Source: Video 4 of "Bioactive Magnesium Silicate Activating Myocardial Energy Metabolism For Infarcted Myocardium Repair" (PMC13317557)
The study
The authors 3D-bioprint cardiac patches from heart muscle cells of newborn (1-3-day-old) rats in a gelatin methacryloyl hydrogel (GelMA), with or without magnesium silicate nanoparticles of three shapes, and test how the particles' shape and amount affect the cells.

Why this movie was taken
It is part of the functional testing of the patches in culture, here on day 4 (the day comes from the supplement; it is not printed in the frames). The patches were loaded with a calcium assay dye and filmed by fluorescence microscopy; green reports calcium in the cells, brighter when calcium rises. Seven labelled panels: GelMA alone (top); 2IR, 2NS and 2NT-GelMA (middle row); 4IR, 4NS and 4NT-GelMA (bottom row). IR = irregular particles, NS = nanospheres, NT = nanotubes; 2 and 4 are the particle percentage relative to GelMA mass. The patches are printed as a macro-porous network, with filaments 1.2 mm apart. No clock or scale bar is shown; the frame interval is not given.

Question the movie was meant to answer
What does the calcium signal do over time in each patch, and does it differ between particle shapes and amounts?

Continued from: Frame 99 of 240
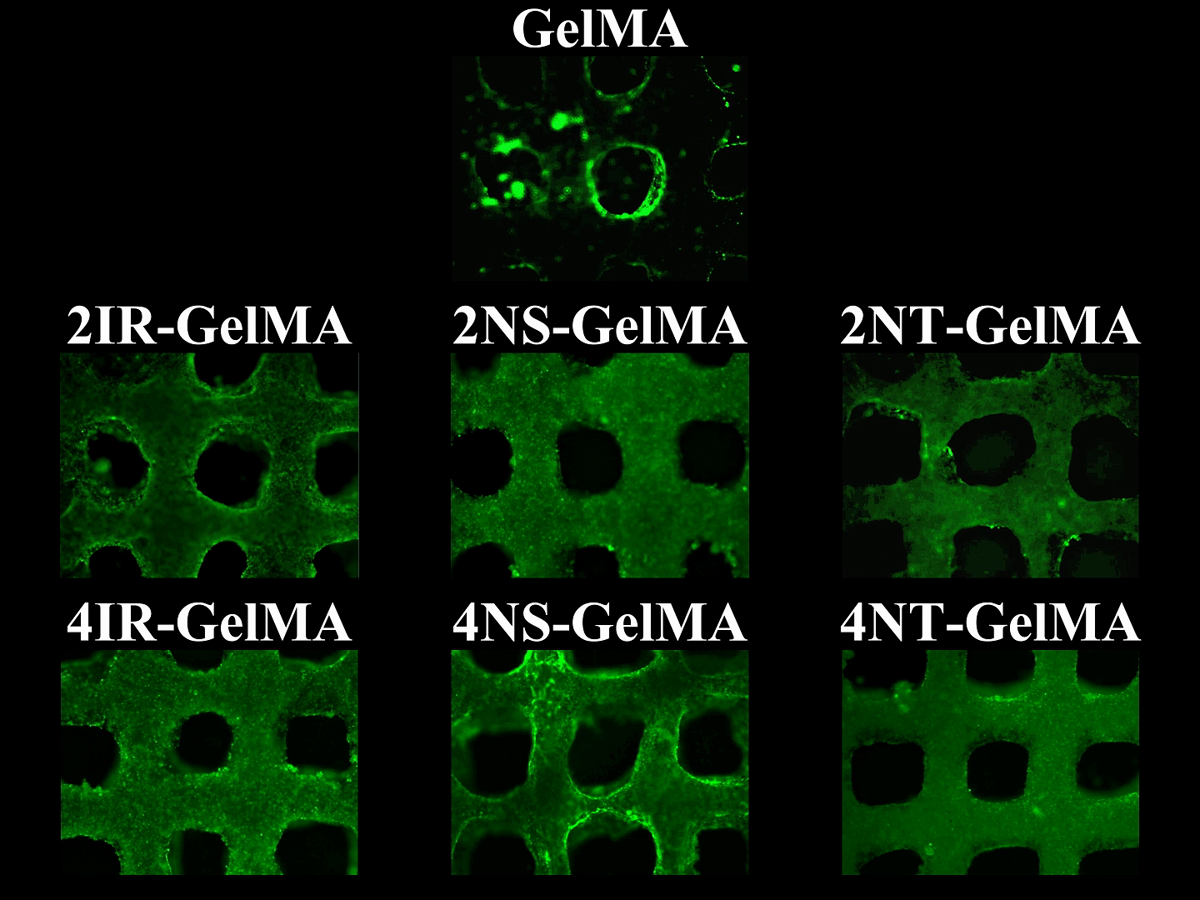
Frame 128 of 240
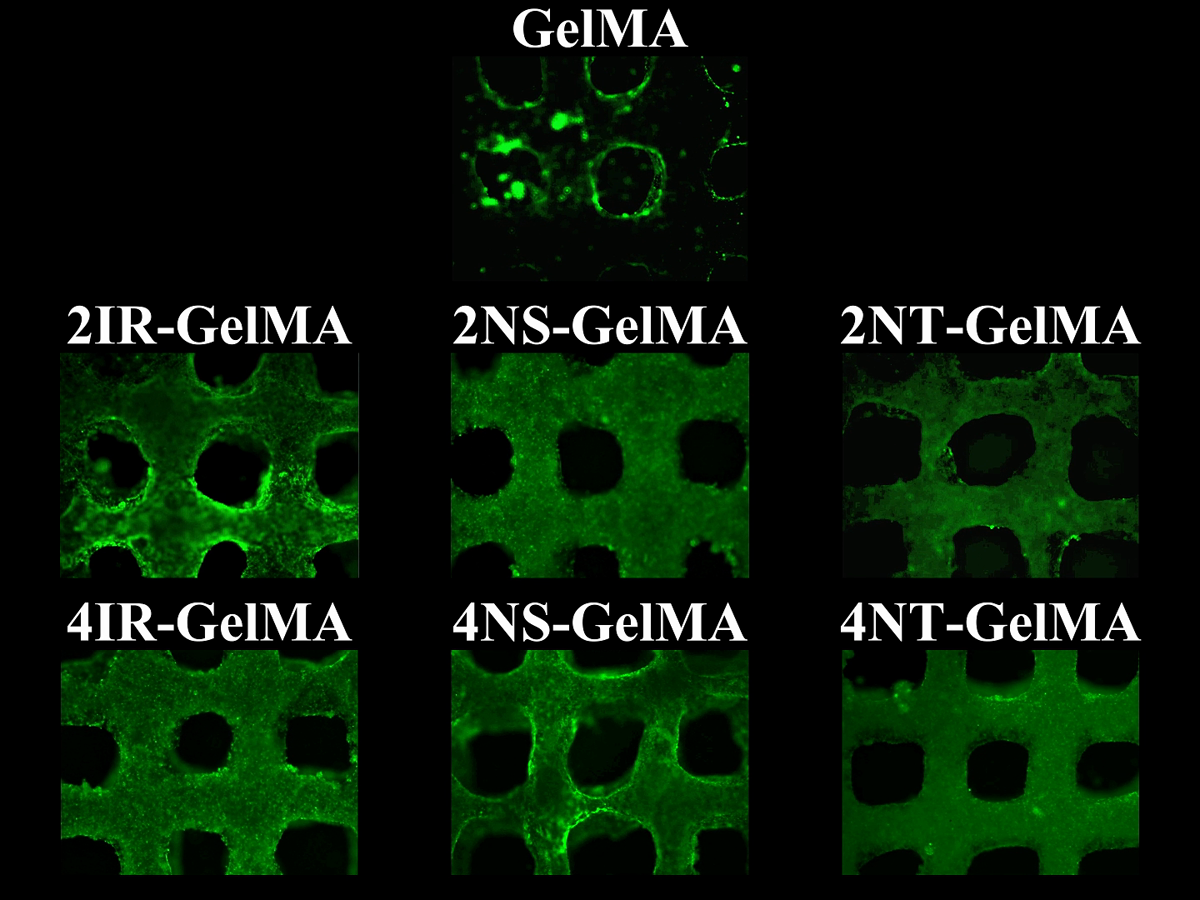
The 4NS cells now repeat a conduction path. Calcium passes from the elongated network at the field edge into the strut beside the central pore, then to the junction below. As that wave fades, the edge network lights again and a second wave follows the same course, reaching the lower junction by the current frame. A repeated source and direction suggest a pacemaker at or beyond the edge, with coupled cells relaying its beats.

2NS repeats its patch-wide rise of about a quarter: an upper filament leads and one lower junction is last. The opposite lower junction and the strut above it then fire alone. A leading end and a local event both argue against drifting illumination.

In GelMA alone, the central rim cells peak, then the opposite side pore, the pore above and, much later, the next upper pore. Such a lag probably reflects sparse coupling.

In 2IR, rims at the lower field edge light first; the lower junctions and struts then flare within a few frames, while the upper junctions stay dim.

4IR sends a wave from the field edge to the central pore's lower rim and on to an upper corner. 2NT's upper rims fire in turn. 4NT is quiet apart from one corner rim.

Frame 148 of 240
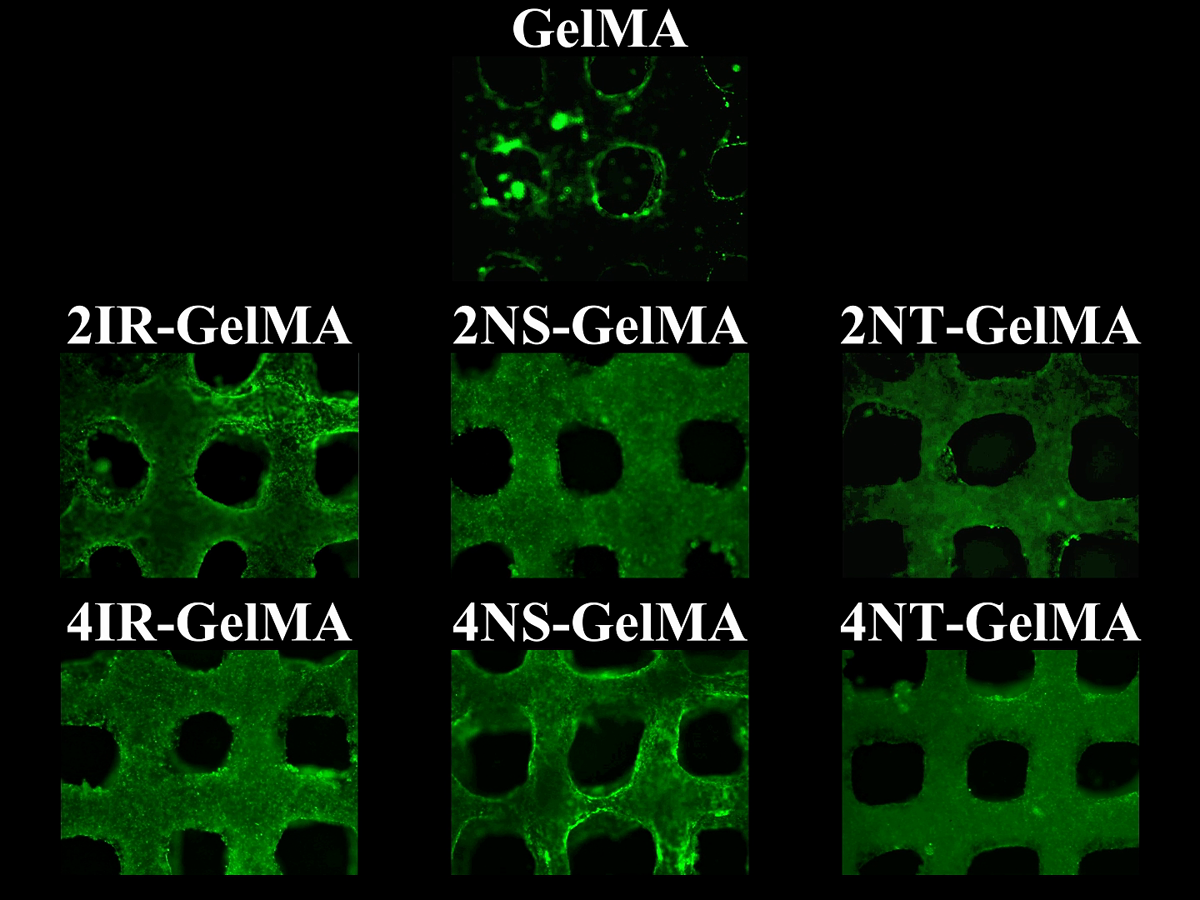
The 2IR cells show clearly that their patch is divided into regions that can fire separately. Calcium in the lower junctions declines smoothly to rest, then cells in an upper junction, which stayed dim during that beat, flare abruptly while the lower struts remain quiet. A separate pacemaker or intermittent conduction between regions could explain this, so "slow beating" does not describe the patch as a single unit.

In 4NS, after a short rest, the elongated networks in the struts on both sides of the central pore light up almost together, then fade as the junctions below brighten. The downward course repeats, but the near-simultaneous start suggests one wave entering both struts or two sources.

2NT fires a brief event, first beside a lower pore, then around upper pore rims and a side pore. GelMA alone relaxes at its central rim as the lower corner pore, which led its earlier beat, brightens again. 4IR rests after its last wave, shows a brief rise at a lower rim, then fires in the strut and junction beside the central pore, a route it has used before. In 2NS, one lower junction and the strut above it fire twice on their own, and an upper filament begins to rise. 4NT shows only a weak rise at a lower rim.

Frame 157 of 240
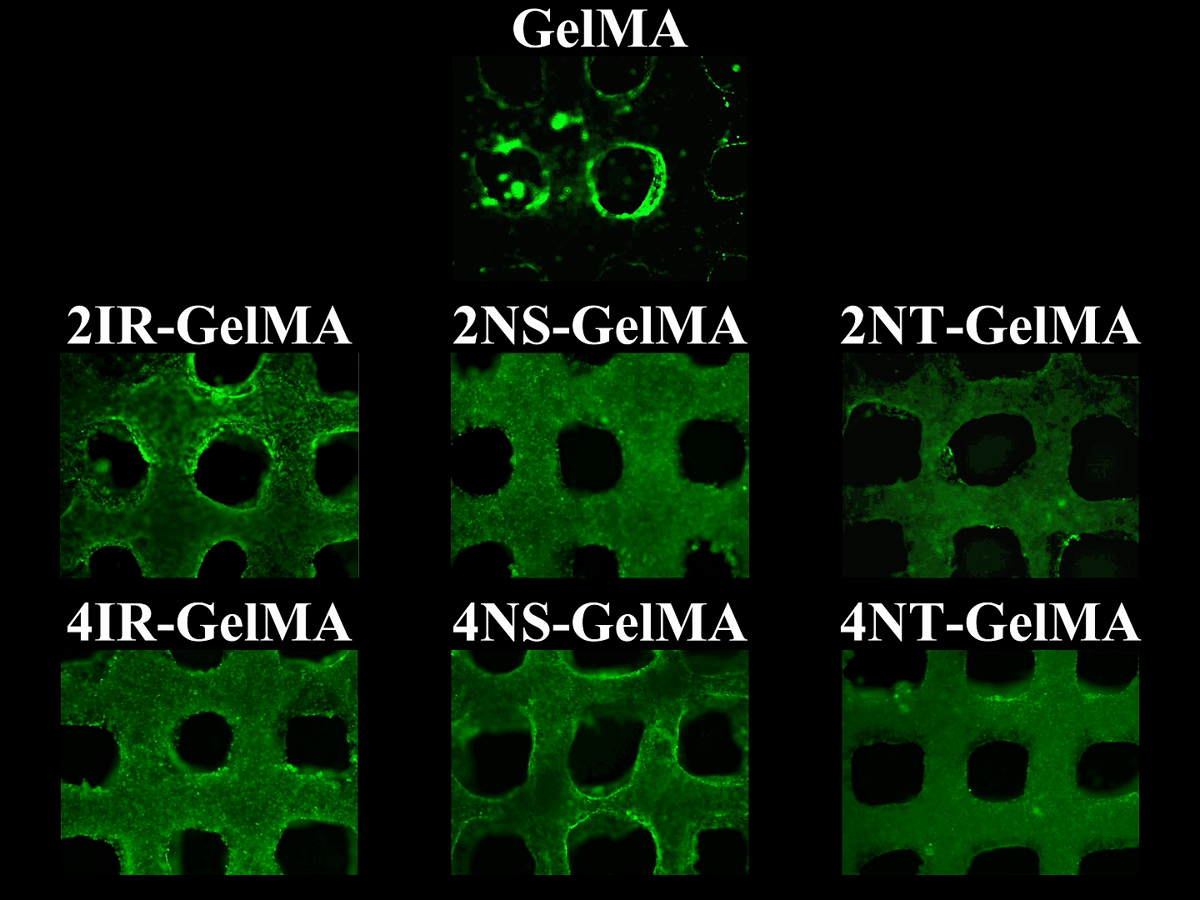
The 2IR cells pass calcium from one upper junction to the next, so the region that fired separately from the lower struts is coupled within itself. As the first junction dims, cells in the neighbouring one and along the near rim of the central pore brighten, then begin to fade, while the lower struts stay quiet. Excitation probably fails on the way down, through weak coupling or cells not yet recovered from their own recent beat.

In GelMA alone, the lower corner pore flares, then the side pore's lower rim, then the central rim, one after another in successive recorded images. If that reflects conduction, the central cells follow rather than lead; independent sites could look the same.

2NS brightens widely for a third time, with its upper filament leading and a side strut and lower junction following, which supports conduction from a stable end of the field.

In 4IR, the wave moves from the strut beside the central pore to the pore's upper rim, then to the lower struts and the pore's lower rim. The 4NS wave reaches the lower pore's rim and dies away. 2NT subsides, with a flicker at one rim, and 4NT brightens slightly at an upper corner rim.

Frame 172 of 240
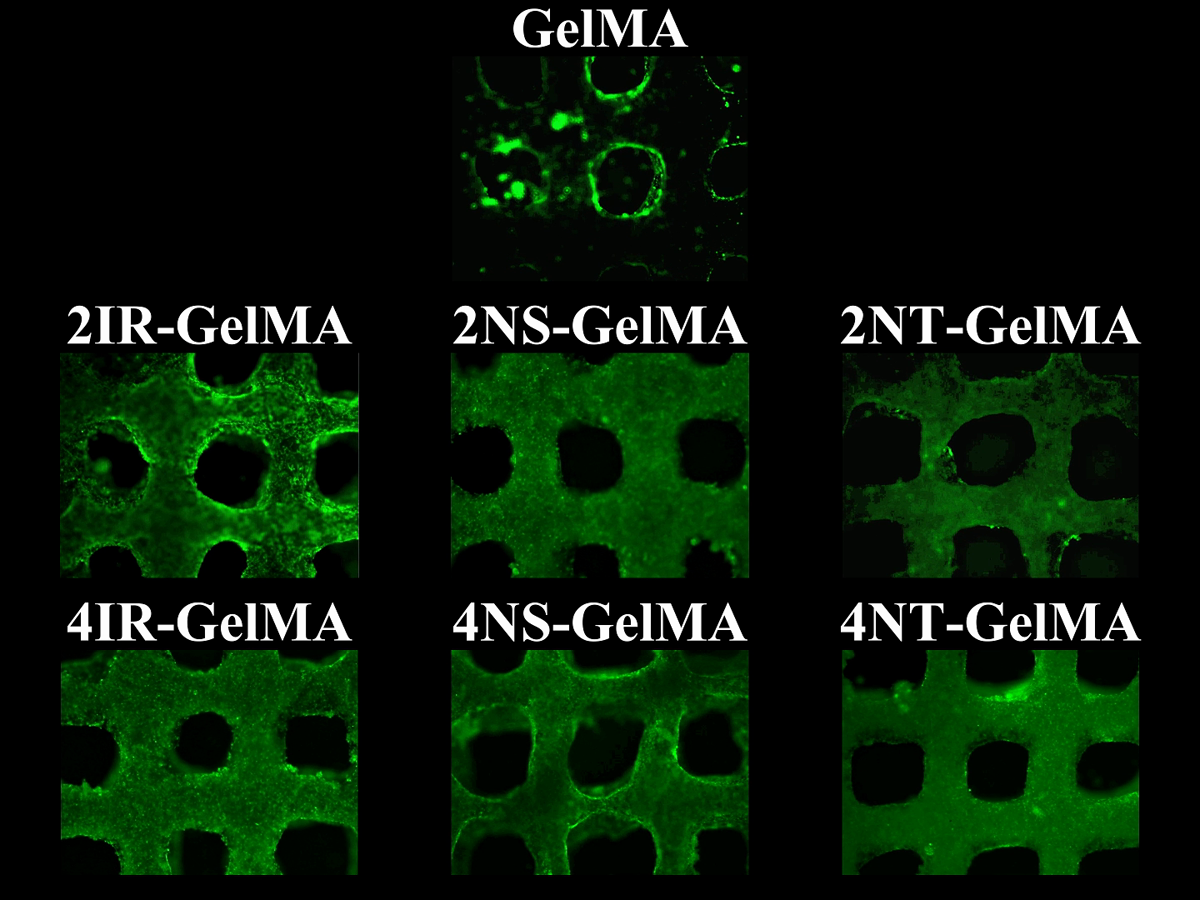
The 2IR cells now carry a calcium transient from the upper region into the lower one, and in the opposite direction to the last beat. After that beat fades, the upper junction that fired second now flares first; its neighbour follows, together with the strut beside the central pore and the lower junction at its end. Because this path stayed quiet below on the last beat, coupling there is probably intermittent rather than absent, and the longer rest may have let the lower cells recover. A rim at the lower field edge lit several frames earlier, so a second entry from below is also possible.

In GelMA alone, the central rim cells peak and then decline while those above and at the opposite side pore rise, repeating the earlier lagged order.

4NT fires widely: an upper pore rim, the central rim and the neighbouring strut rise first, then the far side pore, and the upper rim is high again with a lower rim by the current frame. In 4IR, a side pore's rim is the last to rise before the patch relaxes. 2NT's upper rims fire in turn. In 2NS, the wide transient falls and a lower junction fires alone. 4NS is largely quiet.

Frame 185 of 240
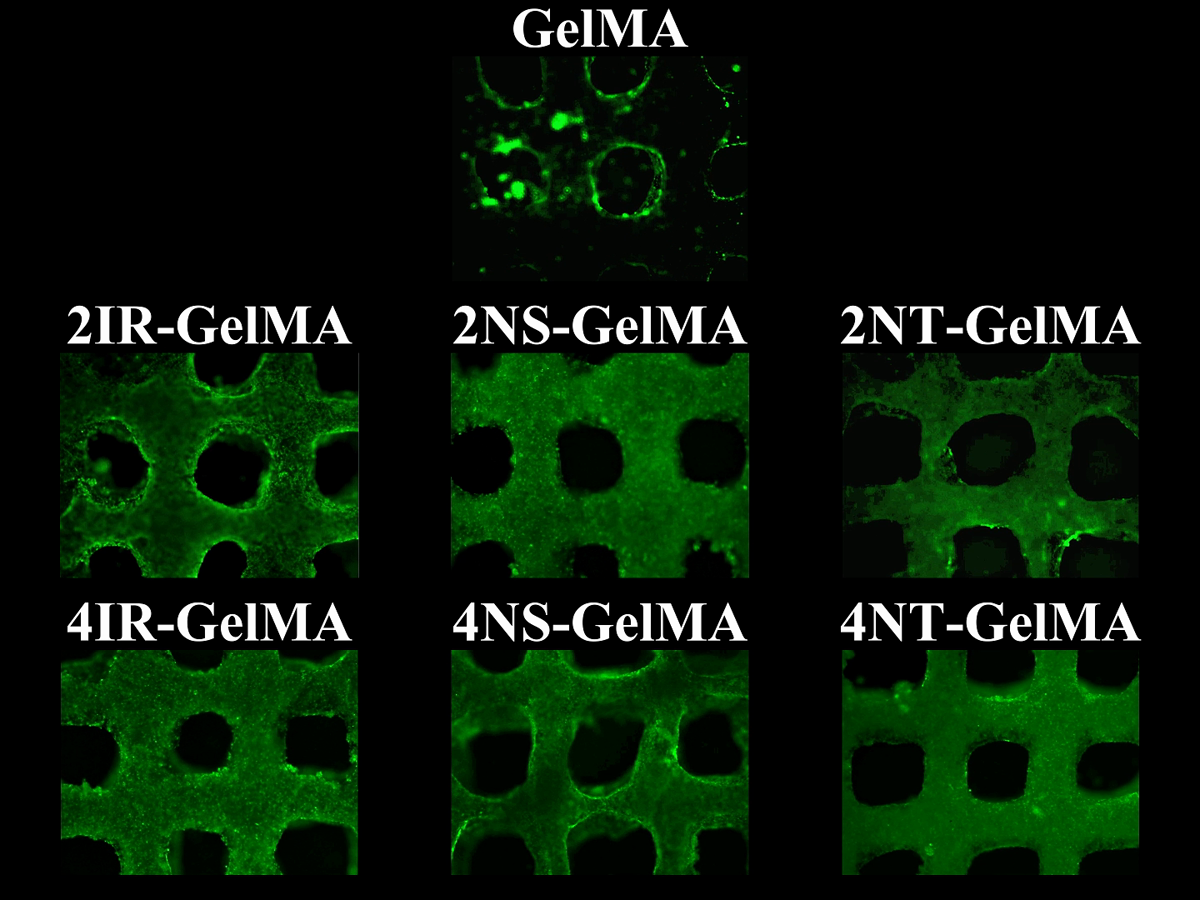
The 2IR cells carry their beat further, around most of the central pore. Calcium stays high in the side strut and its lower junction, then cells in the opposite lower junction brighten as the upper region dims, and those by the next pore at the field edge fade last. This order fits continued conduction, although the lower edge rims were already active and could have supplied their own wave. The strut that would close the loop stays comparatively dim.

In 2NS, the upper filament brightens once more within the last few frames and the strut below it follows, while the lower junctions have hardly begun. A repeated leading end makes conduction with slow beating more likely than fluctuating illumination.

GelMA alone repeats its lagged sequence: central and upper rims decline as the next upper pore brightens. In 2NT, upper rims fire, then a lower pore rim and adjoining strut, close to where earlier events began. In 4NS, a few cells in the strut beside the central pore brighten, perhaps starting another beat. 4NT fires again around the central pore and neighbouring strut, then at an upper corner, and fades. 4IR shows no clear event.

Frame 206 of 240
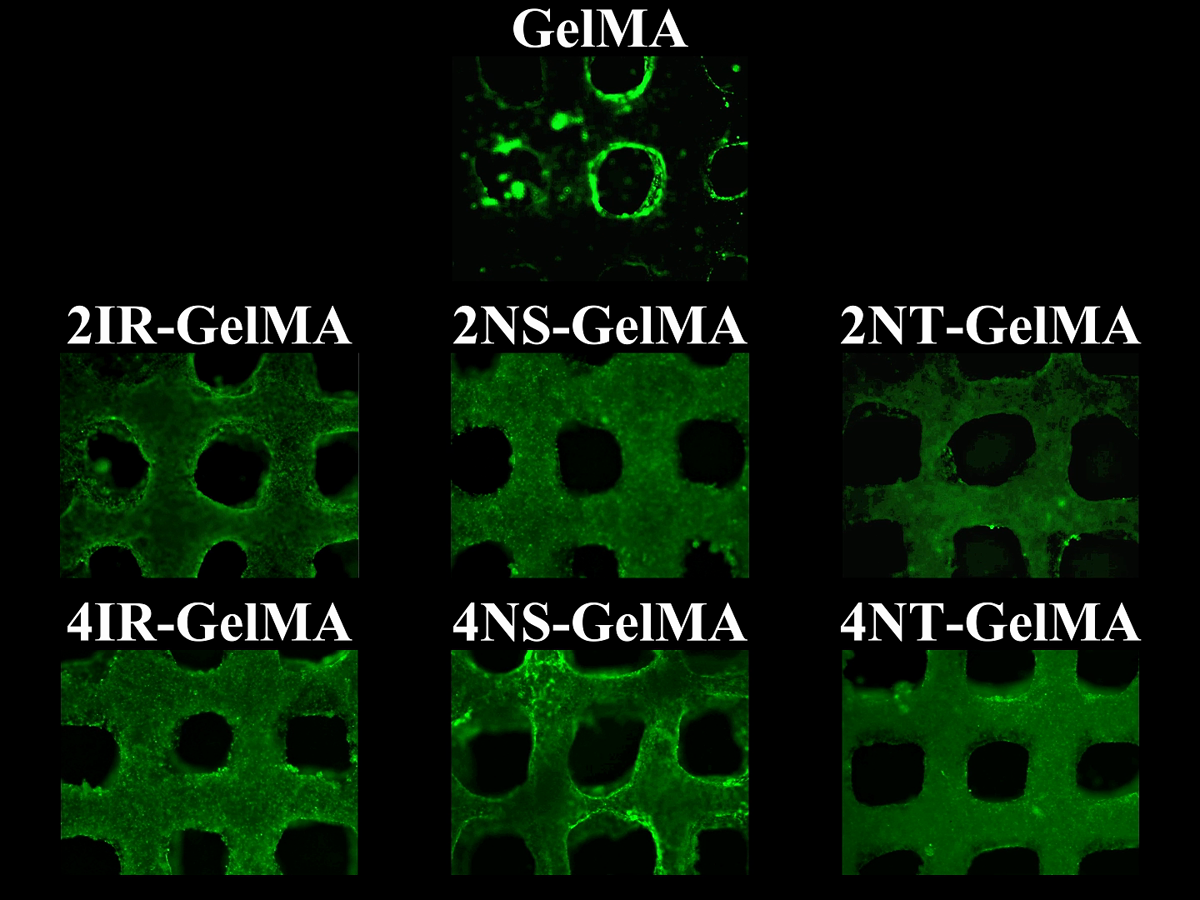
The 4NS cells carry another transient downward. The few cells that brightened in the strut beside the central pore are followed by the whole elongated network there, then the junction and strut below as the first strut fades. The network at the opposite upper edge of the field now lights separately while the lower rims are still raised. This favours at least two entry points or pacemakers in 4NS.

In GelMA alone, the lower corner pore again flares before the center. The central rim then does not fire as a unit: it brightens on the side nearest the clump-bearing side pore, then peaks on the opposite side as the first begins to decline. The opposite side pore and the pore above follow. Excitation probably travels cell to cell around the rim, and the delays across the filament fit sparse coupling.

The 2NS wave reaches the lower filament by about frame 190, then the whole patch falls. 4NT fires widely, at an upper rim, the central rim and the strut between, then at a corner rim. 2NT rises at the lower pore rims, then at a side and an upper corner rim, and relaxes. In 4IR, only an upper corner rim brightens, and 2IR returns to rest.

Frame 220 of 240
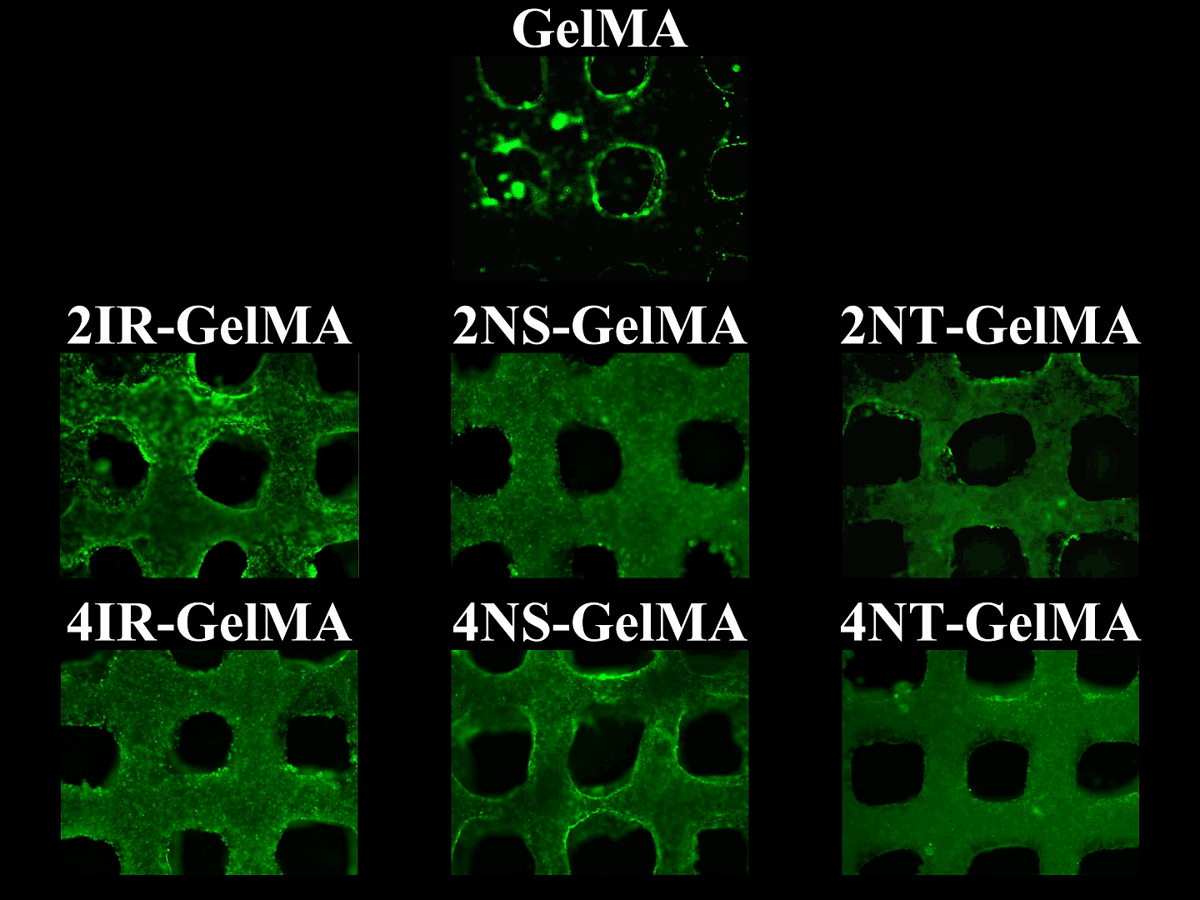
The 2IR cells end a long rest by firing at several separated sites almost at once. Calcium stays low for most of the interval, then within one or two recorded images cells flare in an upper junction beside the central pore, at an upper corner, in the diagonally opposite lower junction and along a lower pore rim at the field edge, while the strut and junction between stay dim. The earlier beat spread around the pore in order, so conduction alone does not explain this start: the lower cells probably also have their own pacemaker, although excitation arriving quickly from outside the field could look the same.

In 4NS, the wave from the upper edge network runs down the adjoining strut, then reaches the lower pore rim as the strut fades and the network rests, repeating its earlier route. In GelMA alone, the central rim relaxes as the next upper pore brightens, again with a lag. 2NT brightens at upper pore rims.

2NS starts a new rise in a lower junction, not in the upper filament that led its earlier wide beats, so it too may have more than one source. 4IR brightens at two edges of the field together. 4NT shows no more than a small rise at one corner rim.

